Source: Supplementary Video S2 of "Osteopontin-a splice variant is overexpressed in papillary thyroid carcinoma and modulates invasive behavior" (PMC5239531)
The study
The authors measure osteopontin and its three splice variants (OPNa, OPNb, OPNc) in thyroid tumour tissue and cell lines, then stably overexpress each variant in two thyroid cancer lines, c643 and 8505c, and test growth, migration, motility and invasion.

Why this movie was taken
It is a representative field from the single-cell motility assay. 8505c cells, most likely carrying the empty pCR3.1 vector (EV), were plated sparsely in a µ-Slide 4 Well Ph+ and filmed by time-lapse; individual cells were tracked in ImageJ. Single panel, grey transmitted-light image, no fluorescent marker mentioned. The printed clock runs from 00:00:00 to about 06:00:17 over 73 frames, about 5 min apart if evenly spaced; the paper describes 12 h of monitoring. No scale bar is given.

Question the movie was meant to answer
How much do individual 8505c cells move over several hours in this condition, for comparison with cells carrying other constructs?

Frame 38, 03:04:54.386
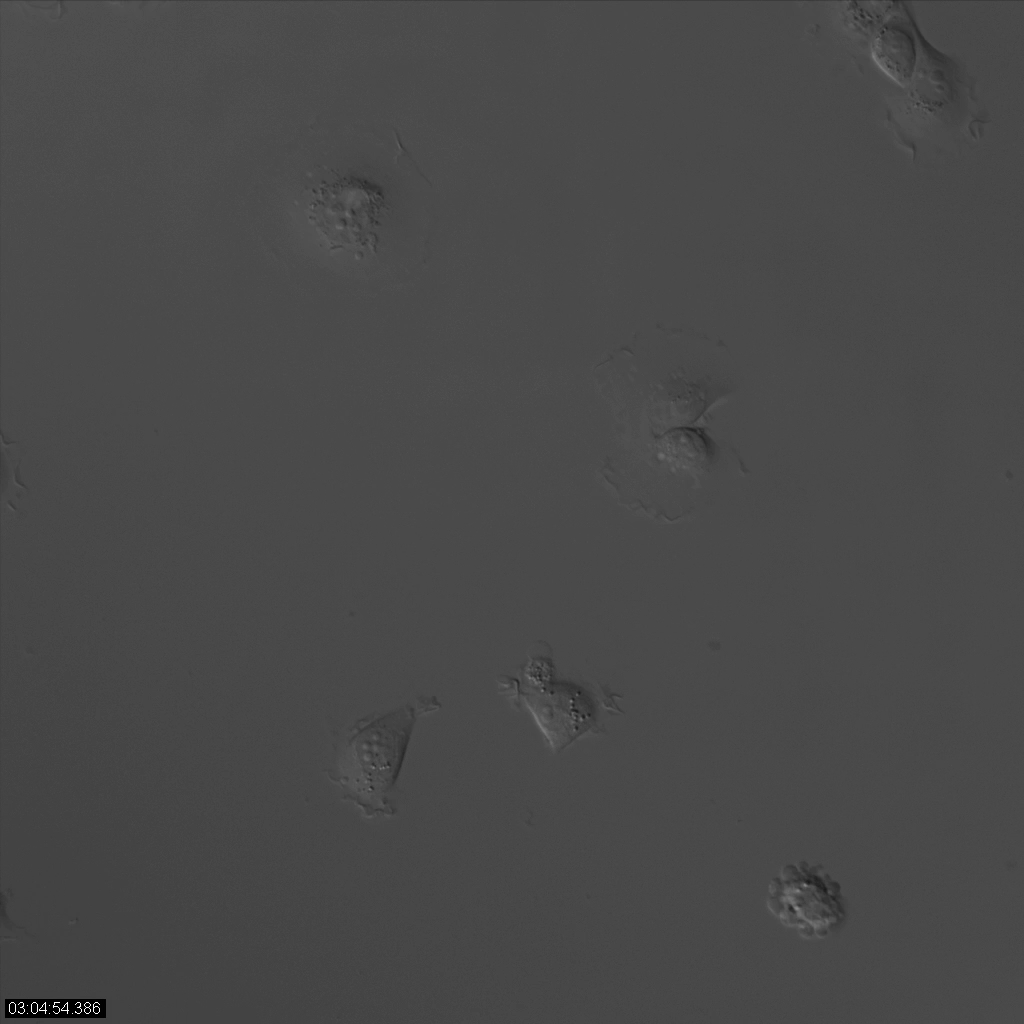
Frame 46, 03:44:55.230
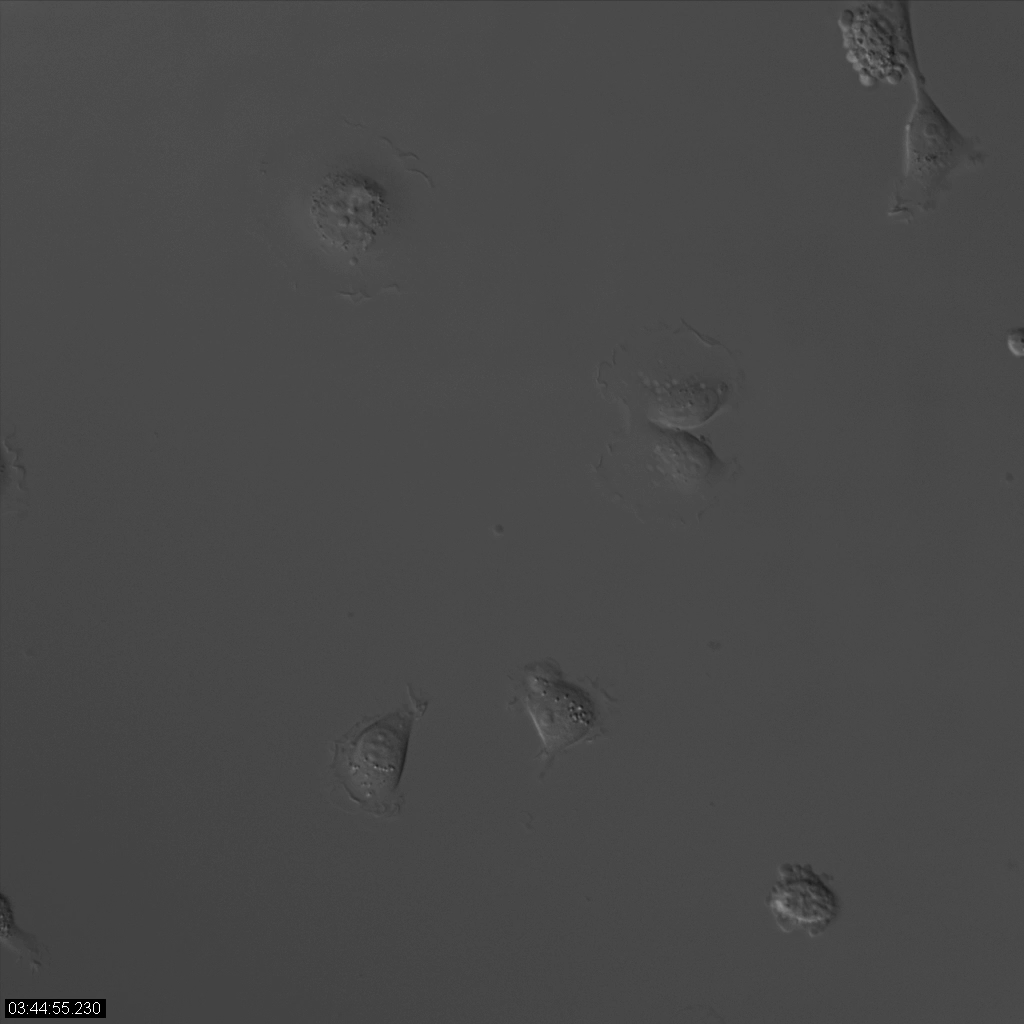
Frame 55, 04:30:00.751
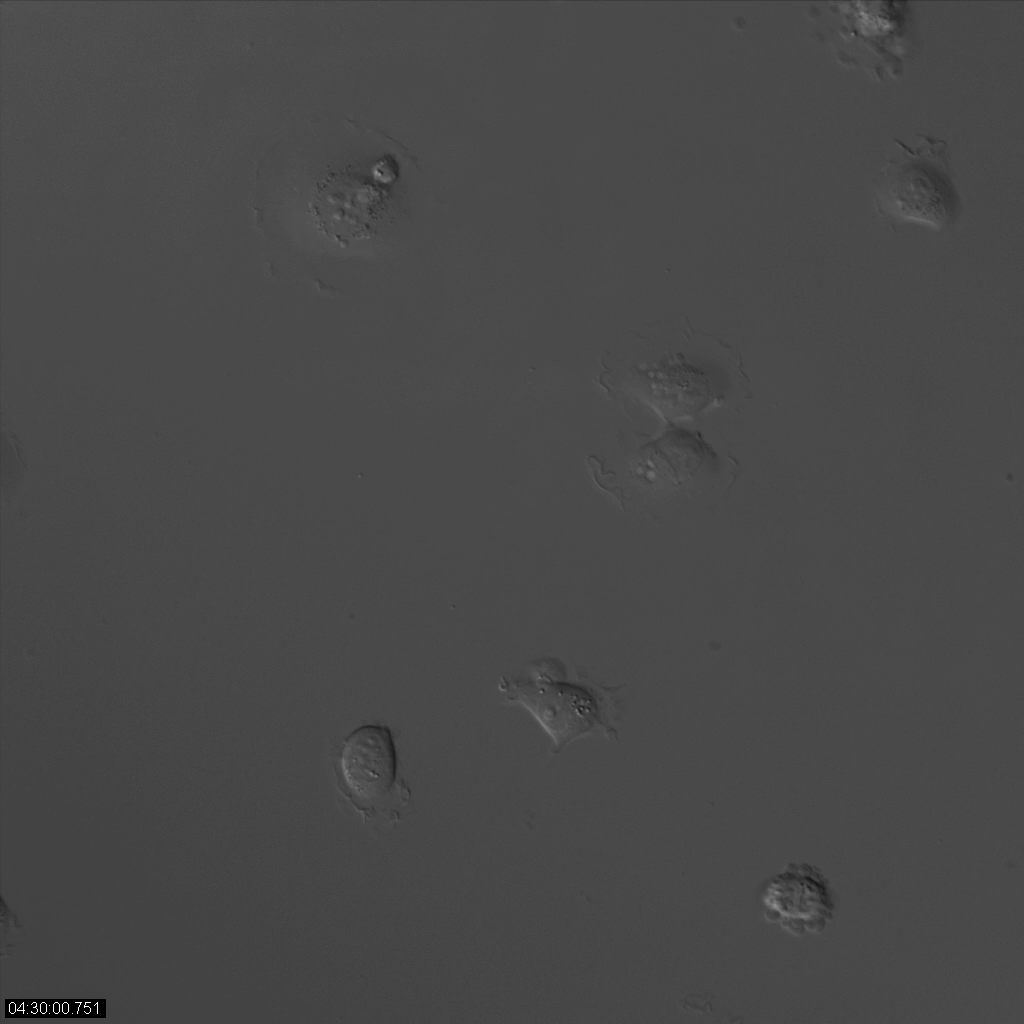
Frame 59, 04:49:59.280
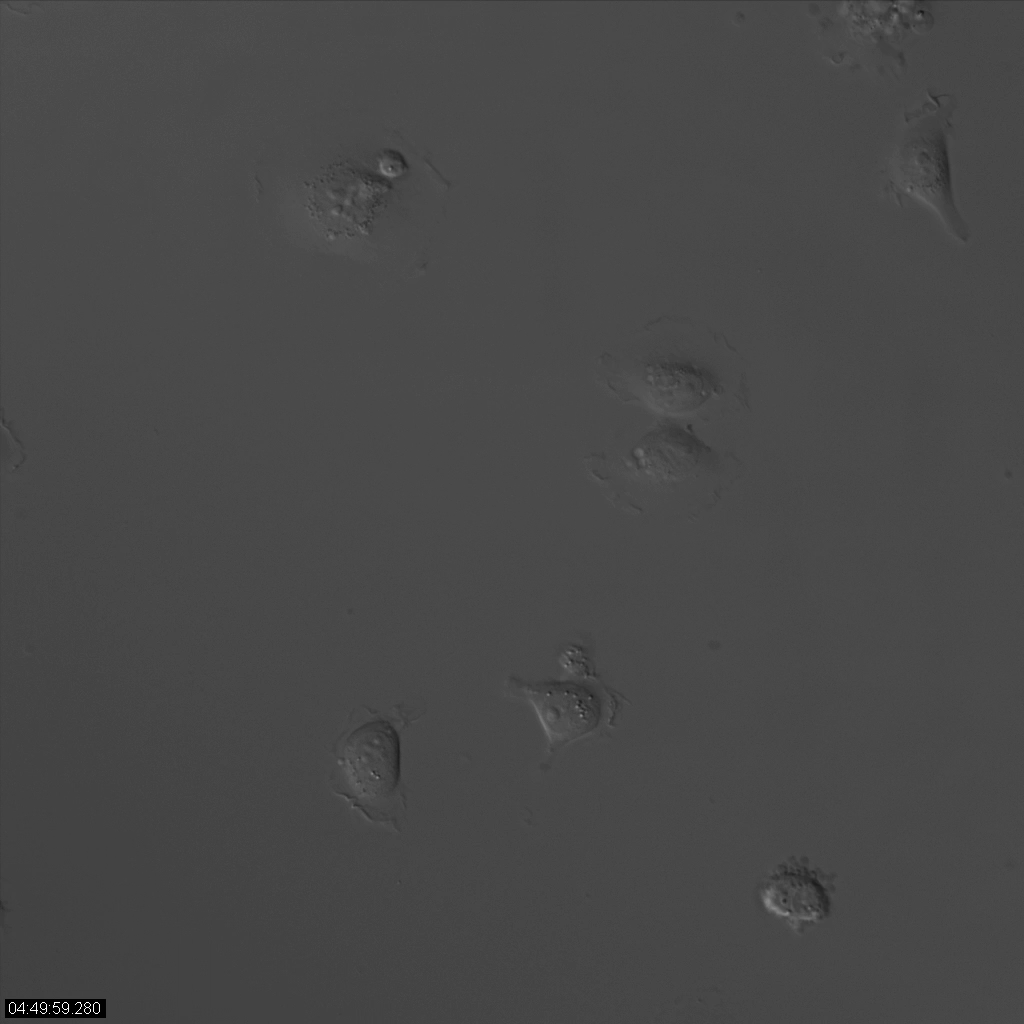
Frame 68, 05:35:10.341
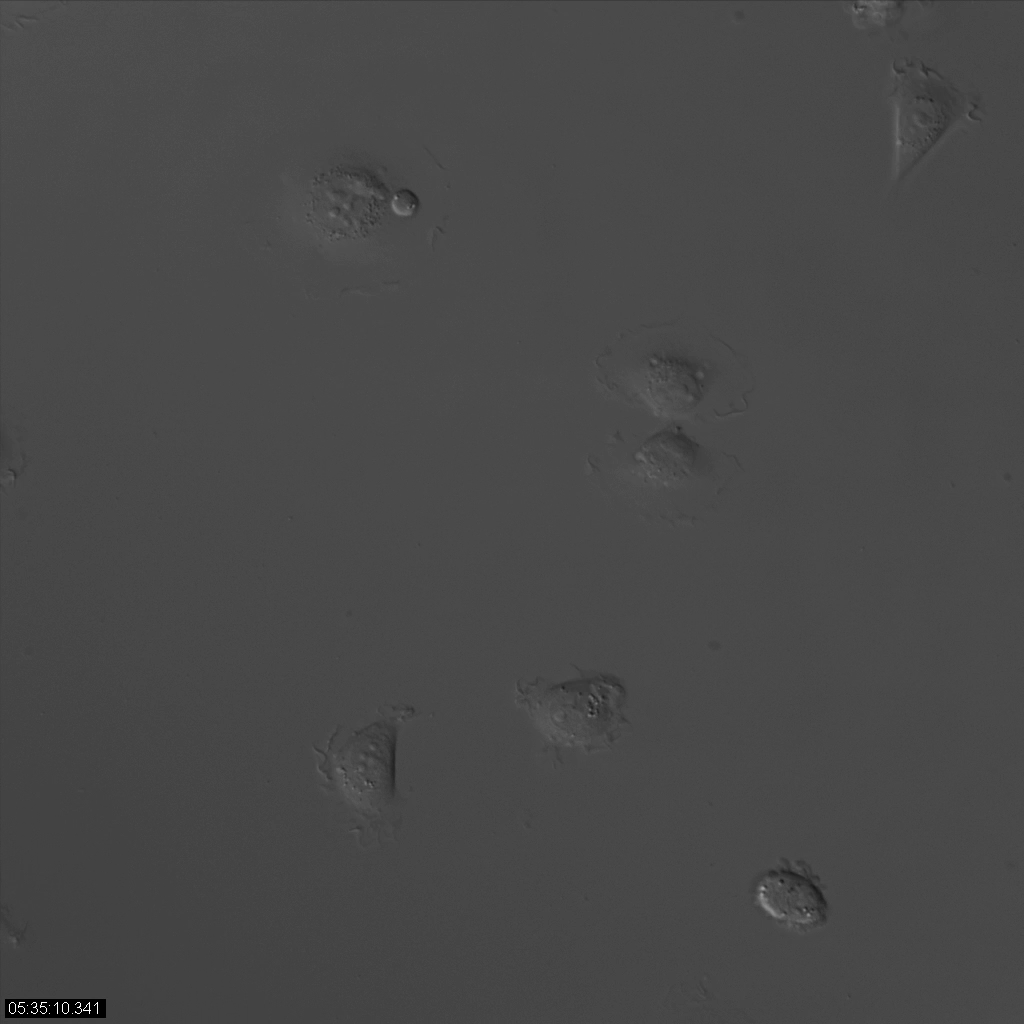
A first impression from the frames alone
The neighbour's reversible blebbing roughly coincides with the leader's taut tail. Seen: the coarsely granular neighbour becomes covered in blebs at about frames 43-45, as the leader narrows and draws its rear into a thin tail reaching that part of the group. It still blebs while the tail is taut (frames 46-50). The tail lets go at about frame 51-52, and the neighbour puts out ruffles again by frame 55 and keeps spreading by frame 59. Established: blebs form when cortical pressure or contractility outweighs membrane-cortex attachment, and pulling on cell-cell contacts can raise contractility. Inference: the tail may have pulled on the neighbour, so that blebbing reports load from another cell rather than apoptosis. The notes treat the tail release and the blebbing as separate events. Against it: this is one pair, blebs outlast the release, and the tail may be attached to the substrate beside the neighbour.

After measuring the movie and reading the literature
Neighbour's blebbing starts before the tail thins
One thyroid cancer cell suddenly became covered in bubbles while a neighbour crawled away from it, but the bubbling began before the connecting tail was thin, and other stretched cells did not bubble while an isolated cell did, so a pull from the neighbour is not shown to be the cause.

The cause of the blebbing cannot be tested here: the film has no force, myosin or death marker, and the event is a single case at the frame edge. What can be tested speaks against a pull by the tail.

The outbreak is real. The granular neighbour is smooth at frame 43 and covered in blebs at frame 44, about five minutes later. Blob counts rise from 3-9 in frames 36-41 to 23 at 44; a brief 14 at frame 42 and a more gradual texture rise make the onset less clean than the pictures. Two control cells and the background do not jump.

The match with a taut tail is poor. At 44-45 the leader still abuts the group. The joint is 26 px wide at frame 46, 13 at 47, 7-9 at 48-51, and gone at 52. Blebs thus lead the thin tail by 10-15 minutes. The tail runs along the third cell's side to the top of the frame in 46-49, then meets the blebbing mass in 50-51, so its anchor is unresolved. Counts fall before release, but the mass is also leaving the frame and focus. Blebs remain in the corner to the end, so recovery is not established.

Counterexamples exist. An isolated lower-right cell blebs in 73 of 73 frames, though it is round and persistent, unlike the neighbour. The leader's earlier tail at 28-32 is not accompanied by blebbing. In the OPNa movie, three cells with stretching and parting bridges show no outbreak in frames 35-64.

The neighbour's own behaviour is a tempting trigger: it withdraws its ruffles and tapers onto the leader just before blebbing. But only 1 of 4 retractions seen is followed by blebs; the smooth cell at 36-41, a coarse cell at 15-16 and the leader at 52 retract without an outbreak. Retraction is therefore not sufficient.

I favour sporadic, cell-intrinsic blebbing with no identified trigger (about 50%, inferred). Retraction or contact loss gets about 20%, injury or early death 15%, the leader's pull 8%. Sudden bleb outbreaks near edge retraction (PMC6056535) and spontaneously blebbing tumour cells (PMC10778383) are published; active contraction of a receiver cell is also known (PMC10511242). The source paper reports distances and migration, not this behaviour. Nothing here needs a new mechanism.

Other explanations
1) N's own edge retraction or loss of its taper onto the leader triggers blebs (about 20%). For: N loses its ruffled front and tapers to the leader over 40-43; the taper is gone at 44. Against: retraction is followed by blebbing in only 1 of 4 cases seen. The third, smooth cell withdraws its ruffles and becomes a tapered oval at 36-41, a coarse cell snaps back its tail at 15-16, and the leader recoils at 52; none shows an outbreak. The 15-16 cell soon leaves view.
2) The leader's pull causes blebs (about 8%). For: contact at 42-43, overlap at 44-51. Against: onset before the thin tail, uncertain anchor, 0 of 1 other main-movie tail, no outbreak in OPNa bridges; the 28-32 partner is near the frame edge, so this control is imperfect.
3) Early cell death or injury (about 15%). For: balloons to frame 73, strong granularity. Against: ruffled sheets around the mass from about 54. Not excluded: no death marker, identity uncertain.
4) Mitotic entry or exit (about 4%). Against: nucleus and nucleolus visible at 43 and no division seen.
5) Artefact or global disturbance (about 3%). Against: steady background and two stable control cells. Focus and exit do distort the decay.

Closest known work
PMC6056535 (opened, passages), nearest: abLIM1-depleted RPE1 cells show massive blebs that suddenly break out during protrusion, with premature edge retraction. Same: sudden whole-cell outbreak near edge retraction. Differs: knockdown, tension from the cell's own spreading.
PMC10778383 (opened, passages): 0-5% of untreated HT1080 cells bleb spontaneously. Same: blebbing cells among ruffling ones. Differs: another line, no tail.
PMC6414319 (opened, passages): dynamic blebbing stops as cells attach and spread; differs in cell type and setting.
PMC10511242 (opened, passages): a receiver cell contracts actively when its partner is activated; shows force transfer is plausible, not that it causes blebs.
PMC9337749 (opened, passages): review of adhesion and contractility in blebbing.
PMC7588466 (abstract only): cadherin friction positions blebs.
Nothing is left as new: a neighbour-pull cause did not turn up in nine searches, but this film does not support it either.

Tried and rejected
My first reading, that N's own retraction causes the blebbing, was demoted after 3 other retractions showed no outbreak. Mask-based minimum width and left-edge roughness failed: segmentation broke up, and roughness did not rise at onset (1.00 to 1.69 at 43-44, below 3.39 at 39). Row-wise widths are used only from frame 46; in 40-45 they include cell bodies. Blob counts include granules and miss low-contrast blebs: the isolated blebbing cell scores only 6-15 and a granular non-blebbing cell 3-9, so bleb state in other cells is judged by eye and low late counts for N do not show absence. The OPNa movie has different contrast, so small blebs could be missed.

